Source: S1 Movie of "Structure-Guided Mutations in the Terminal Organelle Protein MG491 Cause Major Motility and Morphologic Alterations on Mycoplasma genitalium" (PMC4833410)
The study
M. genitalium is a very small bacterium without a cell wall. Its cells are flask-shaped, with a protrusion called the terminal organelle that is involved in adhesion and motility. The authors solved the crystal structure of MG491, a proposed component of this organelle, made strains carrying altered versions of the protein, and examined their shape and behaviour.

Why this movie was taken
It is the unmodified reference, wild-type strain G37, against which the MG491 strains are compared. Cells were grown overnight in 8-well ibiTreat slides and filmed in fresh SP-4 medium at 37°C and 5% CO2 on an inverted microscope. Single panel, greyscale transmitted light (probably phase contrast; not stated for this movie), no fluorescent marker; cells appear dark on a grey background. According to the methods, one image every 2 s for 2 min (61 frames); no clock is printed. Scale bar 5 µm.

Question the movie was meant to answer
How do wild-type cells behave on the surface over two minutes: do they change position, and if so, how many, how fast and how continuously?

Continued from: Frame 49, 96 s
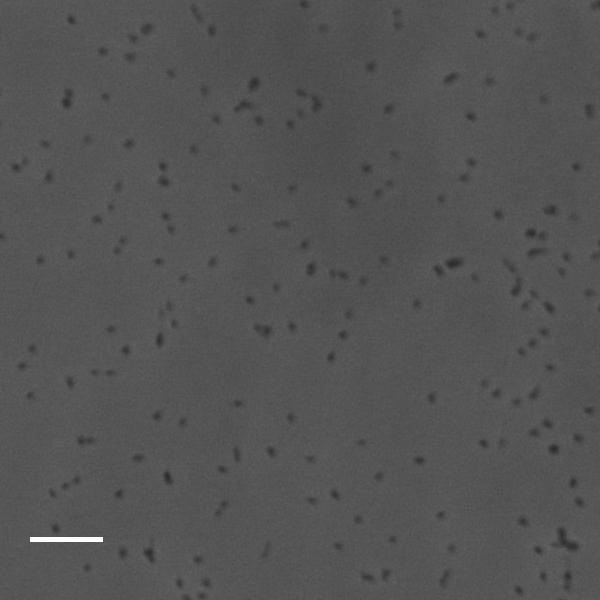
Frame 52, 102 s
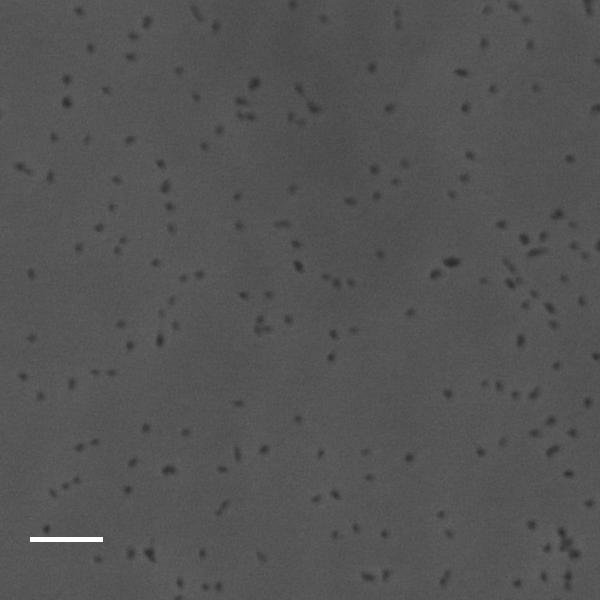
Gliding dissolves the loose row of three below the string as quickly as it formed, supporting the view that it was not a daughter chain. Its two lower cells meet by 98 s and pack into one dark body, while the third glides about 0.8 µm toward the end of a string member.

A compact mid-field body opens into an L of three cells, so it too held several. At upper left a touching pair parts from about 0.65 to 1.5 µm with one cell fixed, another one-sided release.

The partner of the large, dark body swings through roughly another 85° beside it, so its pivoting is sustained and probably self-driven. The body against the string also shifts around its contact without displacing the string. The large clump retracts one arm and lines up diagonally, its members still rearranging.

An isolated cell curves through about 65° in steps of 0.35 to 0.5 µm per 2 s. The fixed row of three and several pairs have still not moved at 102 s.

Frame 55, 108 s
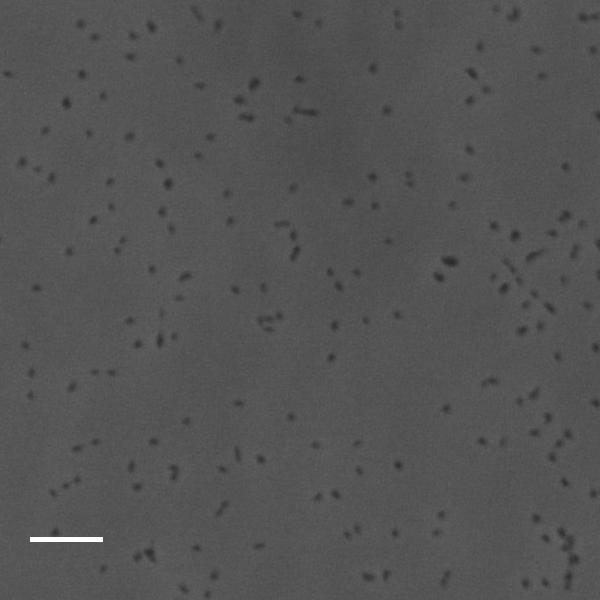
Gliding cells keep re-forming groups, and attachment to a neighbour remains reversible. The body lying against the stationary string swings by nearly a right angle and peels away, while the string holds still and a single cell glides in on its other side. This release suggests that its grip on the string was weaker than its own drive. The partner of the large, dark body keeps pivoting, by roughly another 80°.

Below the string, two cells about 0.9 µm apart join into a bent unit, while an elongated unit opens into two cells about 1.1 µm apart. In mid-field a single joins the L of three, and the large clump extends to touch the elongated pair beside it. These gains show that groups grow by collision, without division.

One isolated cell curves through about 80° in steps of 0.35 to 0.4 µm per 2 s, so drive remains steady. The row of three and several pairs are still fixed at 108 s.

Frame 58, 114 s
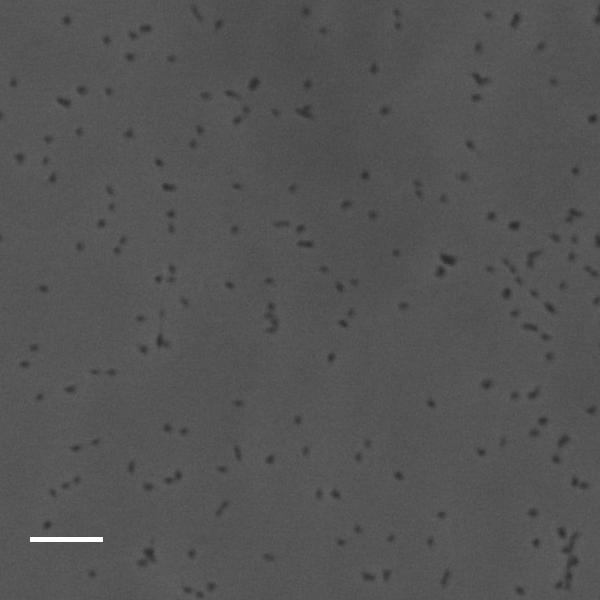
Individual *M. genitalium* cells still glide at their early speed, with no sign that drive is wearing out near two minutes. Above the bare area, one isolated cell takes steps of about 0.4 µm per 2 s while curving through nearly a right angle. Another below takes similar steps through about 65°, whereas a cell beneath the string manages only about 0.2 µm per 2 s. The slower cell is the typical one: most movers take about 0.2 µm per 2 s, so drive or surface grip varies about twofold between cells.

Packing continues: the bent unit below the string folds into one compact body by 112 s, and two cells about 0.9 µm apart join nearby. On the left, a dark body moves and opens into two cells beside an approaching single. The mid-field L lengthens into a near-vertical row, while an elongated unit above swings by nearly a right angle. The large, dark body's partner shifts about 0.4 µm into contact with it.

The fixed row of three, several pairs and the string still hold position, favouring stable anchoring or non-motility over brief pauses.

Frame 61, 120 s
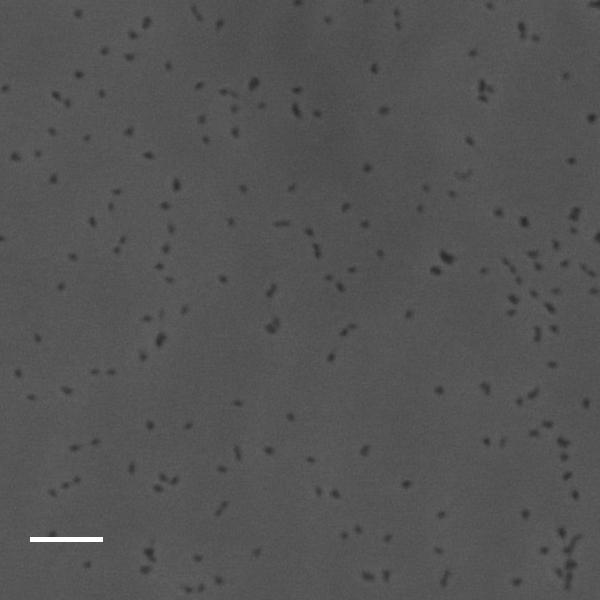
Gliding cells still make and break contacts as the two minutes end, at unchanged speed. One of the faster isolated cells, at left, takes steps of about 0.4 µm per 2 s, covering 1.2 µm (0.2 µm/s). Two pairs in the upper middle widen from about 1 to 1.4 and 1.6 µm, while elsewhere two cells about 1.1 µm apart pack into one body. The mid-field row loses its end cell, which glides up to a single cell to form a new pair, so release and capture depend on individual cells.

Right of the bare area, one cell that had kept its place from the start fades from 116 s into a faint, broad arc. It may lift partly off the surface and out of focus or change shape; the image cannot decide.

The row of three, several pairs and the string never yield. The wild-type baseline is therefore mixed: about four fifths of bodies glide, typically at about 0.1 µm/s and up to 0.2 µm/s, beside a lasting stationary minority. Most well-isolated movers have run round small circles, about four turns each, so a path near 15 µm usually leaves a cell only about 1 µm from its start. No pairing proves division.

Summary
Wild-type *M. genitalium* cells glide over the surface, each under its own power, and most well-isolated movers glide in small circles. In other work, the terminal organelle carries a complex of P140 and P110, in which P110 holds the site for sialylated sugars [PMC6203739, PMC7280502]; binding and release are probably coupled to core movements. Neither organelle nor adhesins are resolved here.

By 6 s many cells were moving in different directions beside motionless ones, which excludes flow or drift. From 12 s most paths curved, and by 30 s about half of the well-tracked movers had closed a full circle. A turn typically took about 25 s on a radius near 0.4 µm. Clockwise and anticlockwise circlers were about equally common, and most cells kept one sense throughout. Speed did not decline over two minutes.

Gliding continually made and broke contacts. Packed groups reopened (32–42 s, 74–78 s), the dark pair formed at 60 s split into lobes by 78 s, and a body peeled off the string by 108 s. Circling explains some recurring meetings: the pair that seemed linked at 18 s closed and reopened about every 20 s as one cell circled beside a fixed partner. A lasting minority never yielded.

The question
Wild-type cells do move, and most do so. About 35 of some 165 bodies keep their place for the two minutes, so roughly four fifths move; packed groups and a few very tight circlers make this approximate. A published count for isolated wild-type cells is higher, 93.8% motile at a mean of 0.152 µm/s [PMC2759538].

Movers average about 0.1 µm/s along their paths (middle half about 0.08–0.14); only the fastest reach 0.2 µm/s. Because they circle, change of position is small: movers tracked throughout cover about 15 µm but typically end only 1 µm from their start. A few run long, gently curved paths instead, up to about 10 µm net. Gliding is mostly continuous, with near-stops in about a twentieth of the time of clean tracks, some probably during contacts.

The movie answers speed and path shape well, and fraction and continuity approximately. It cannot show what MG491 contributes without the mutants.

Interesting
1. Each cell's circle has its own size and sense, so the bias is probably built into the cell, perhaps as the angle of its organelle; deletion of MG217 alters both organelle curvature and gliding [cited in PMC8475190]. Confidence: high for the circling, moderate for the cause. Test: label the organelle and compare its angle with the circle of the same cell.

2. Stationary bodies are more often elongated than movers (about three in ten against one in ten). They could be dividing cells, since *M. pneumoniae* cells stop gliding while a second organelle forms [PMC2759538]. Yet one elongated unit near the top edge glides about 2 µm, stops by about 30 s and then stays put, so immobility can be a switchable state. Confidence: moderate for the association, low for the cause. Test: hour-long tracking with a labelled organelle protein, scoring stops, restarts and division.

3. The large clump reshapes repeatedly, from a bar to a compact mass by 60 s and then to a branching chain by 120 s, with little net travel. The large, dark body beside the string circles slowly, turning clockwise through about two thirds of a turn or more. Several cells pulling against each other would explain both. Confidence: fairly high for the remodelling and turning, moderate for the cause, since passive rearrangement is possible. Test: compare clumps of non-motile but adherent mutants, and track labelled members within mixed clumps.

